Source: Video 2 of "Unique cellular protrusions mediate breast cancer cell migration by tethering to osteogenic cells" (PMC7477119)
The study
The authors culture breast cancer cells with bone-forming (osteogenic) cells and other bone cell types, and test whether and how these neighbours affect cancer cell movement.

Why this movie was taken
It is the mixed-culture condition of a 2D migration assay; a companion movie shows the cancer cells alone. MCF-7 human breast cancer cells (red fluorescent label) and unlabelled osteoblasts (in the paper, the human line hFOB 1.19; visible only in the grey transmitted-light image) were seeded together in one chamber of a removable Ibidi silicone insert and allowed to attach; the insert is then removed, so cells can leave their starting area. Here the seeded area is on the right. The first frame appears to show the insert wall still in place (vertical band), but the paper does not say so. Single panel, live imaging, one frame every 45 min, clock from 0 to 2 d 0 h 45 min. Field 1.75 x 1.29 mm; scale bar 400 µm.

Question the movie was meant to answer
When MCF-7 cells share a chamber with osteoblasts, do they leave the starting area, and how do they behave relative to the osteoblasts?

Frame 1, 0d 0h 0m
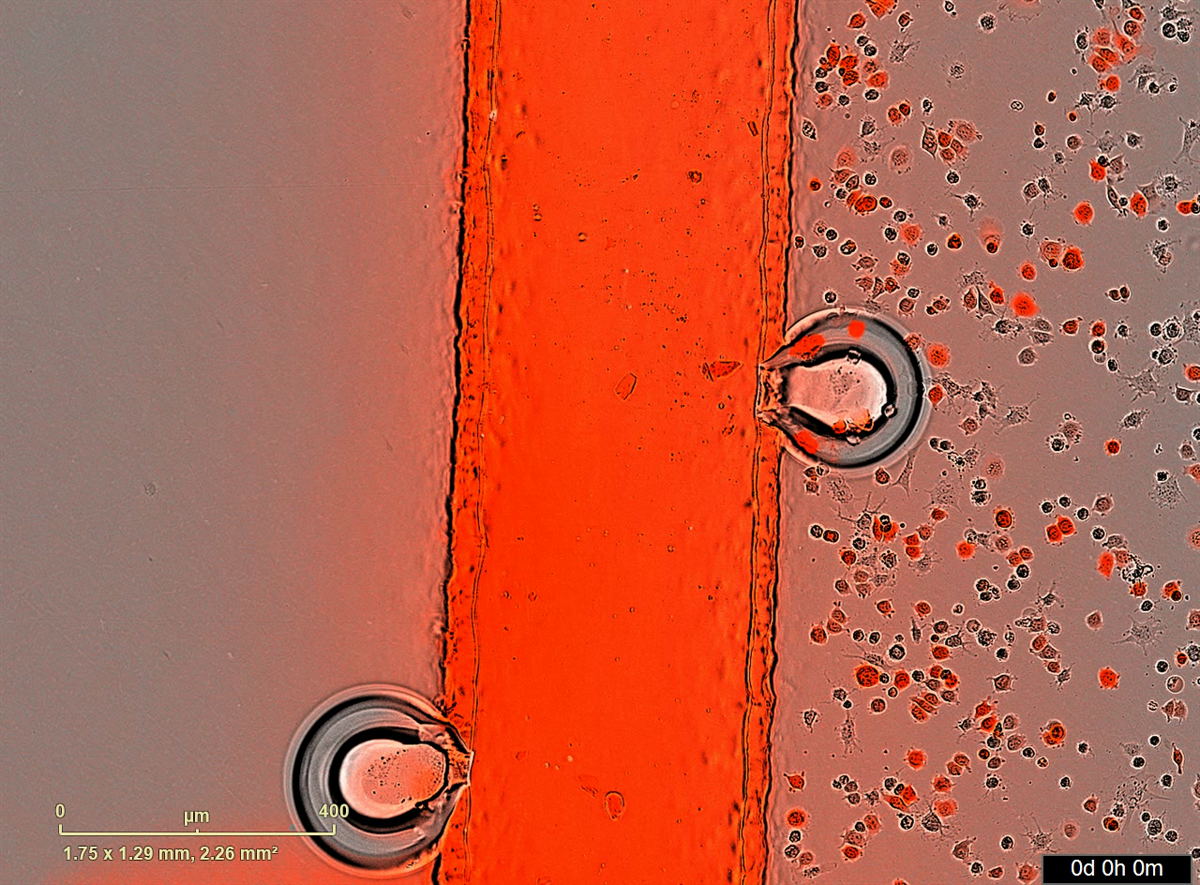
Two cell types share this chamber. MCF-7 cells are luminal breast cancer cells that keep E-cadherin junctions, so alone they usually form cohesive islands and move little. Osteoblasts are mesenchymal: they crawl singly on integrin adhesions, lay down collagen-rich matrix and secrete chemokines and growth factors. The experiment asks whether such neighbours, by contact, matrix or soluble signals, change how the cancer cells move once free space opens beside them.

For now the population is still attaching and is confined. The labelled MCF-7 cells are mostly round and compact, single or in pairs and small clumps, so their adhesions and junctions are probably immature. Among them, unlabelled cells range from round to flattened and star-shaped with thin, spiky protrusions; the spread ones are most likely osteoblasts that have already gripped the substrate. Some round unlabelled cells could be osteoblasts yet to spread, or MCF-7 cells with weak label. The two types are intermixed, with no obvious sorting, and much bare substrate remains between them, so crowding is unlikely to be a strong drive outward yet.

The insert wall appears to block exit: cells lie right up to its edge, and the far side is empty. The wall's own glow hides any label there, so it should not be read as cancer cells.

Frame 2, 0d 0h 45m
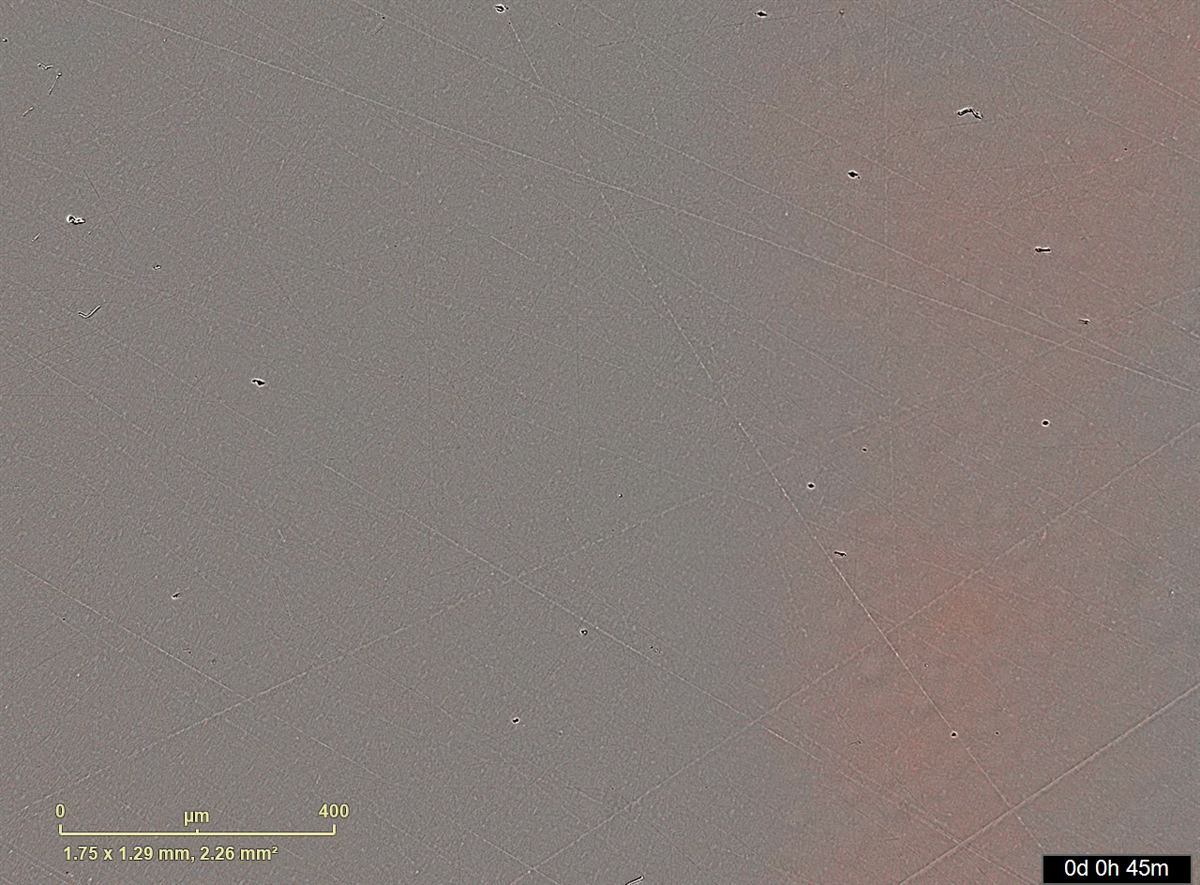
The cells cannot be followed over this interval. No MCF-7 cell or osteoblast is in focus, and the sharp scratches and tiny specks suggest the image plane now lies on a plastic surface, perhaps the underside of the dish. The missing cells should therefore not be read as death, detachment or departure: hundreds of attaching cells would hardly leave so cleanly in 45 min.

What remains is a diffuse haze of MCF-7 label over the seeded side, with little on the far side. It probably comes from labelled cells still near their starting area, but it is too blurred to show positions, shapes or contacts with osteoblasts, and unlabelled osteoblasts would leave no such trace.

The wall and its glow are gone, which fits removal of the insert between frames. If so, the cells now have a free edge, but whether either type has begun to spread or crawl into it cannot be judged yet.

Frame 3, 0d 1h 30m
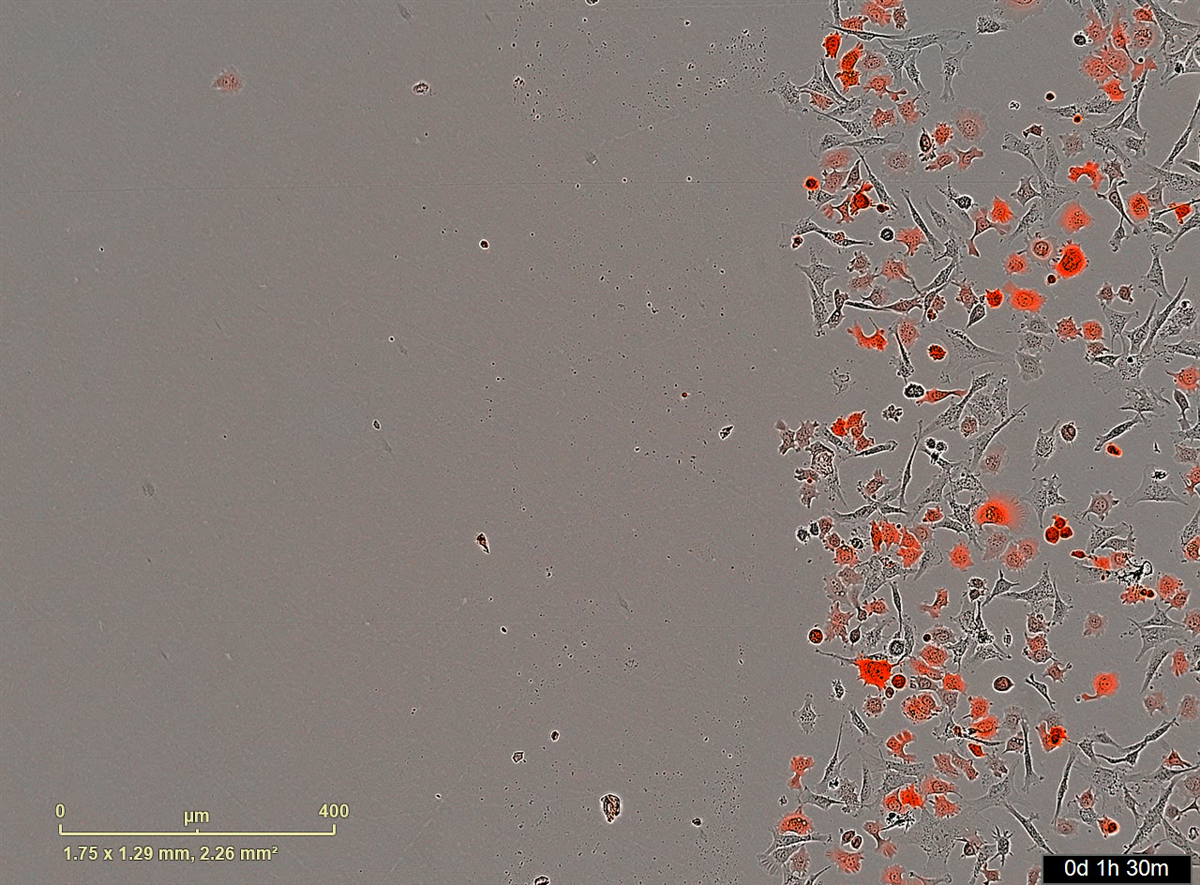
The insert is off and both cell types now have a free edge, but they have used the time mainly to spread, not to leave. With focus restored, the cells are still in their seeded area, confirming that the blank frame was not cell loss. Many MCF-7 cells, mostly round at the start, are now flat and polygonal with short spikes, while unlabelled cells, probably mostly osteoblasts, are long spindles or stars. This fits integrin adhesions maturing and actin pushing the membrane outward; the exact timing is hidden by the lost frame.

The front remains nearly straight, as the wall left it, with both types along it and no clear leader. MCF-7 cells form small clusters and often touch osteoblasts, but contact alone does not show signalling. Some round cells persist, whether unspread, dividing or dying.

One faintly labelled cell lies about 0.8 mm into the open area; crawling that far in 90 min is implausible, so it probably floated there and settled.

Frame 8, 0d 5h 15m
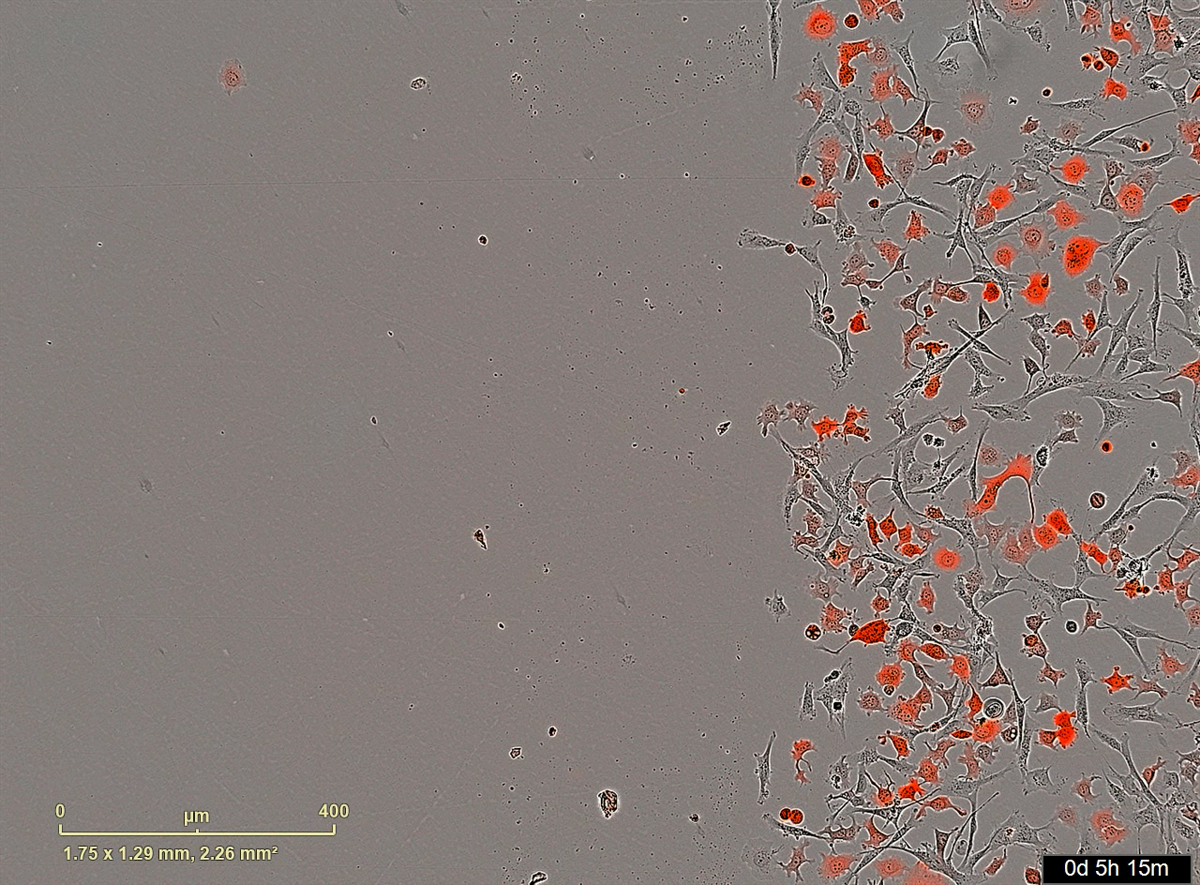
Osteoblasts are now the more motile partners, while MCF-7 cells mostly change shape in place. Unlabelled cells, probably osteoblasts, have lengthened into spindles and repositioned among their neighbours. A few poke up to about 70 µm beyond the original edge, singly or loosely linked. This fits mesenchymal crawling by actin protrusion and rear retraction, but there is no general advance.

MCF-7 cells at the edge gain little ground. One bright cell stretches, then shortens again with a small shift mainly along the front; another, deeper in, spreads into a crescent with a long arm. Such remodelling beside osteoblasts could reflect contact or soluble cues, or just continued spreading. Some formerly round MCF-7 cells have also flattened, so attachment was still finishing.

At the lower edge, one MCF-7 cell rounds up and later becomes two round cells, probably a division. The isolated labelled cell in the open area barely moves, supporting the idea that it settled there rather than crawled.

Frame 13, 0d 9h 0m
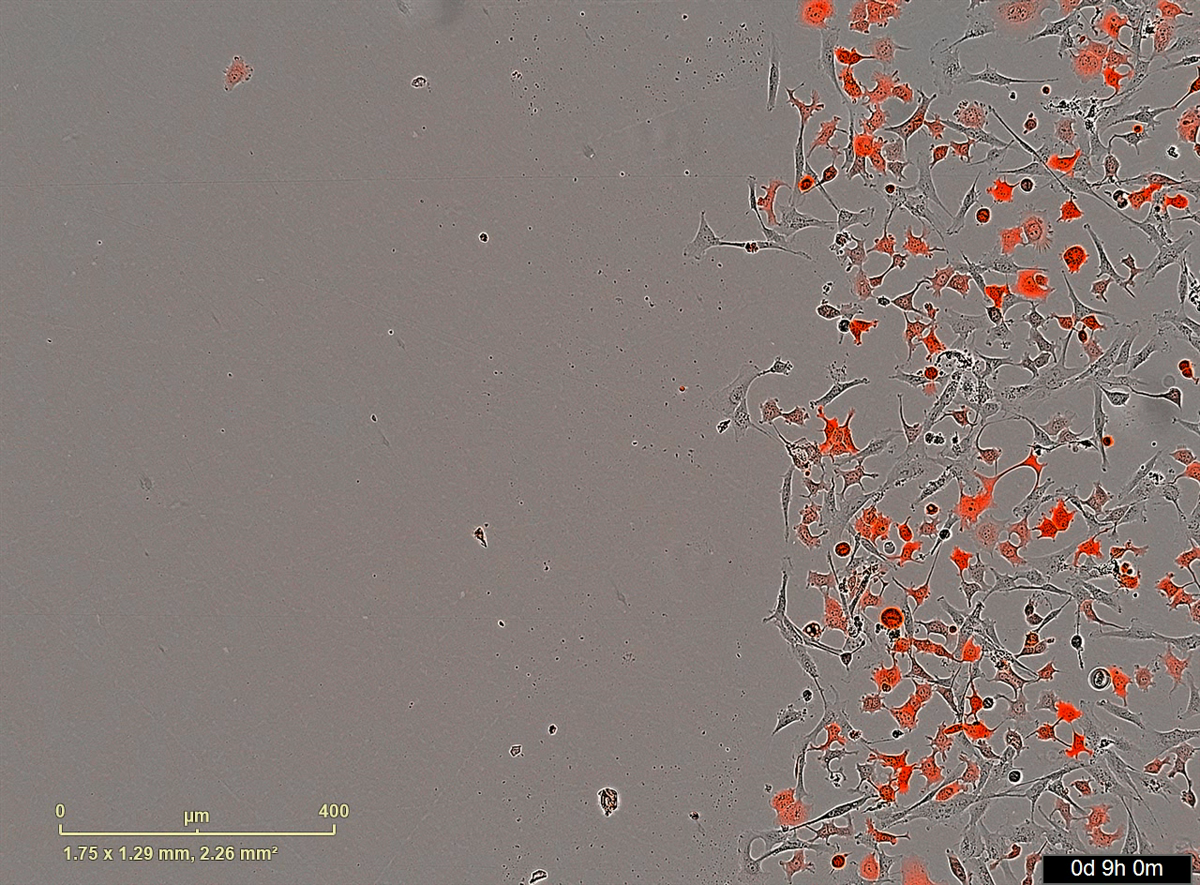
A few osteoblasts are now leaving the seeded area, and at least one MCF-7 cell has reached the front beside them. The leading unlabelled spindle gains about 70 µm over 3.75 h, with a broad protrusion ahead and a long tail behind, as in mesenchymal crawling. A small, weakly labelled round body, either a rounded MCF-7 cell or a remnant of one, sits on its tail and travels outward with it, so it is being carried. Just behind, a spiky MCF-7 cell shifts outward by a similar distance and stretches against an osteoblast process. The contact makes guidance by osteoblasts possible, but one cell cannot show it; most MCF-7 cells still remodel in place, and the crescent-shaped one withdraws its long arm.

Turnover continues. Two large MCF-7 cells round up, probably for mitosis, and the earlier round pair at the lower edge has respread, supporting division. Deeper in, spindle cells, probably osteoblasts, break into granular fragments that collect in a clump, suggesting some are dying.

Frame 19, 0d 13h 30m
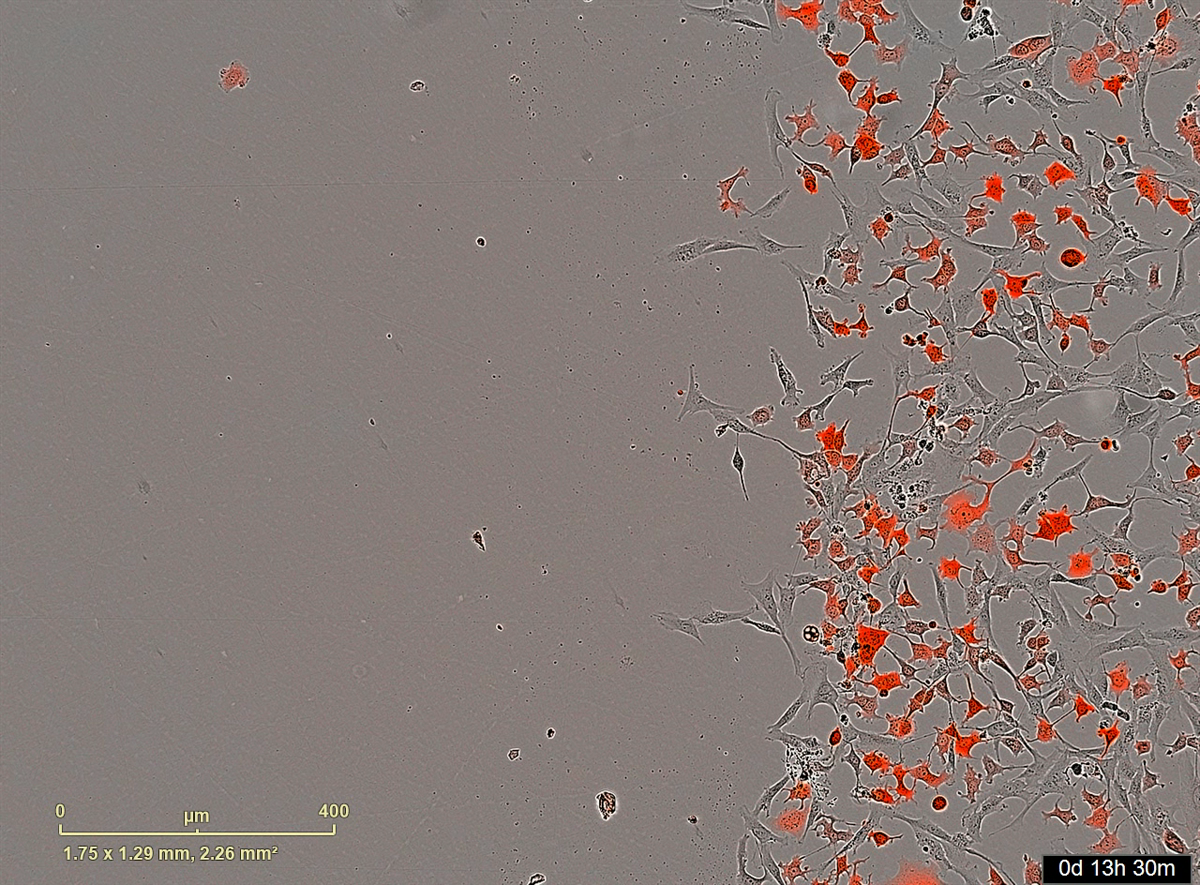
Osteoblasts continue to lead the exit, and a minority of MCF-7 cells follow. At three places along the front, unlabelled spindles, probably osteoblasts, reach farther into bare substrate. The lower one or its chain pushes its tip out about 150 µm, much of that between about 10.5 and 13 h, a burst faster than the upper leader's. The spiky MCF-7 cell near the upper leader moves steadily out by roughly 50-60 µm and now lies in the open beside osteoblasts. Osteoblast contact, secreted cues or simply free space could explain this; most MCF-7 cells at the edge barely advance.

Another marginal MCF-7 cell shows a physical link between the types. As the osteoblast beneath it moves away, a thin strand between them lengthens to about 100 µm by 10 h 30 min, then is gone at 11 h 15 min, and the cancer cell stays put. The contact can thus be stretched without moving the cell.

The large MCF-7 cell rounded at 9 h was indeed in mitosis: its chromosomes line up as a plate, it splits, and the daughters respread within about 3 h. At the lower edge, an unlabelled cell breaks abruptly into granular fragments, suggesting apoptosis.

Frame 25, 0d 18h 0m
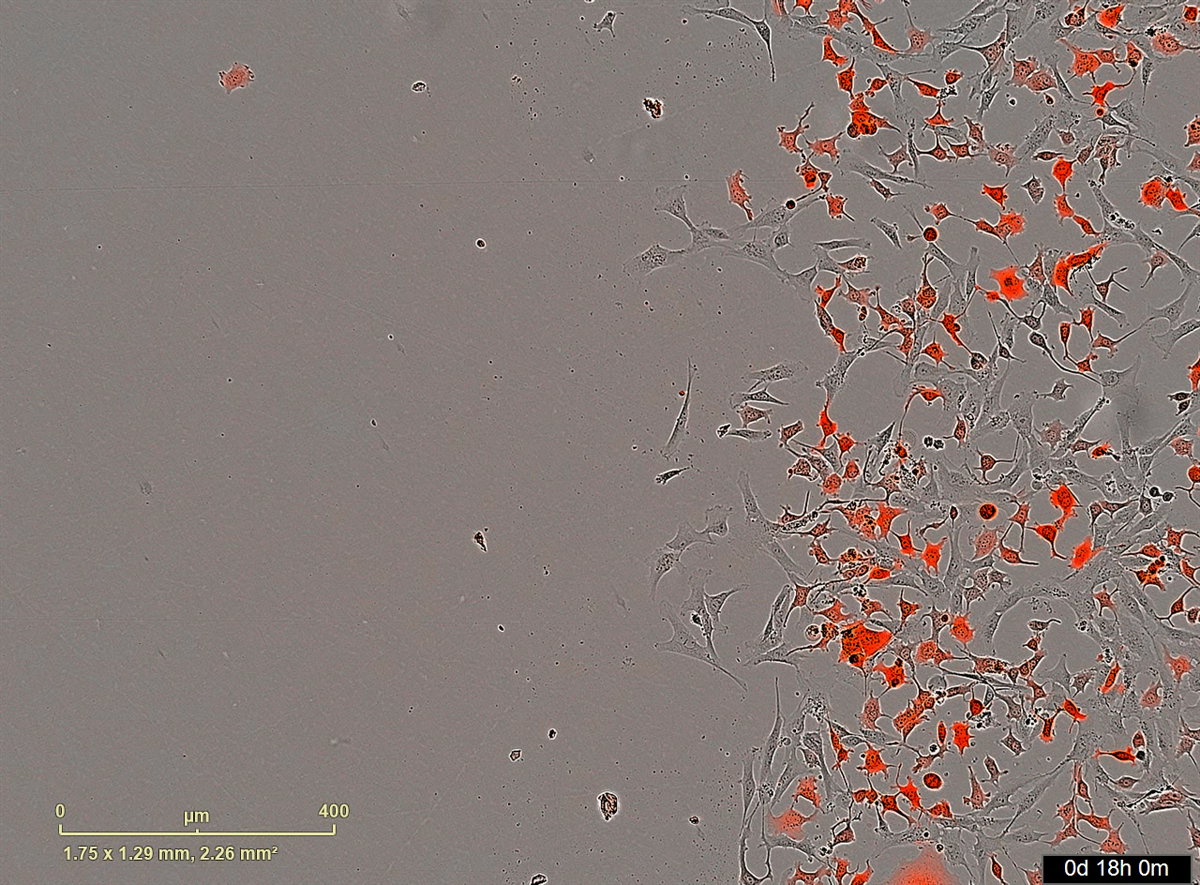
Osteoblasts are now pulling ahead of the MCF-7 cells rather than leading them out as a unit. At the upper exit point, the leading unlabelled spindle, probably an osteoblast, gains about 45 µm, and similar cells fill in behind it as a loose, branching group. In the lower group, cells fan out along the front with little further outward gain, while a middle spindle turns parallel to the edge. Such turning and lateral spreading fits individually polarised mesenchymal cells.

The spiky MCF-7 cell beside the upper group stalls and even slips back slightly. Its neighbours' advance has not carried it along, so lying near moving osteoblasts is not enough. A compact, weakly labelled round body, a rounded MCF-7 cell or remnant, fares differently: it sits directly on an osteoblast and is carried about 90 µm outward between 15 h 45 min and 18 h.

The deep, bright round MCF-7 cell was not dying: it becomes two-lobed near 15 h 45 min and respreads, so it was probably in slow mitosis. The former crescent-shaped cell now rounds up, perhaps to divide. Many MCF-7 cells inside the area now have small bodies with long thin stalks, often ending on neighbours.

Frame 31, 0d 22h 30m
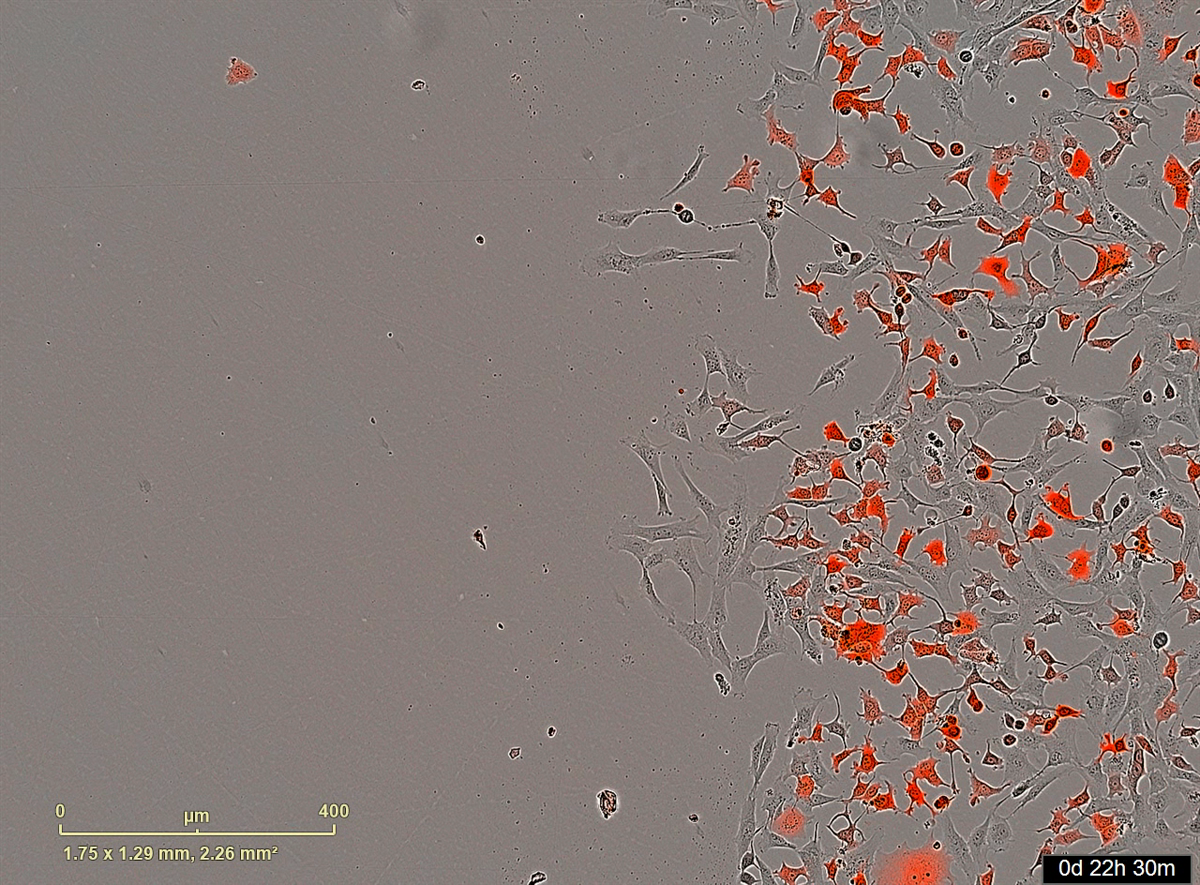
Osteoblasts keep invading the free space, but as a dispersing population that leaves most MCF-7 cells behind. In the upper group the leading osteoblast gains about 70 µm and stretches into a long spindle, while the loose, branching network behind it breaks into separate cells. A patch of bare substrate opens behind them, so the outermost cells are crawling, not being pushed by crowding. At 22 h 30 min one of these front cells is round with a bright central bar, probably metaphase, so osteoblasts also divide out here. The lower group reaches about 65 µm farther, and the middle spindle crawls along the front to join it.

The spiky MCF-7 cell still makes no outward progress. The weakly labelled round body riding on an upper osteoblast, by contrast, is carried about 160 µm farther out, roughly 35 µm per hour. Firm attachment to a moving osteoblast can therefore transport cancer-cell material, though this body shows no crawling of its own. A few weakly labelled cells in the middle shift outward by roughly 40 µm among osteoblasts, but their dim label makes their identity less certain.

Deeper in, one round MCF-7 cell splits into two within 45 min. Another stays round throughout without dividing, suggesting delayed mitosis or impending death.

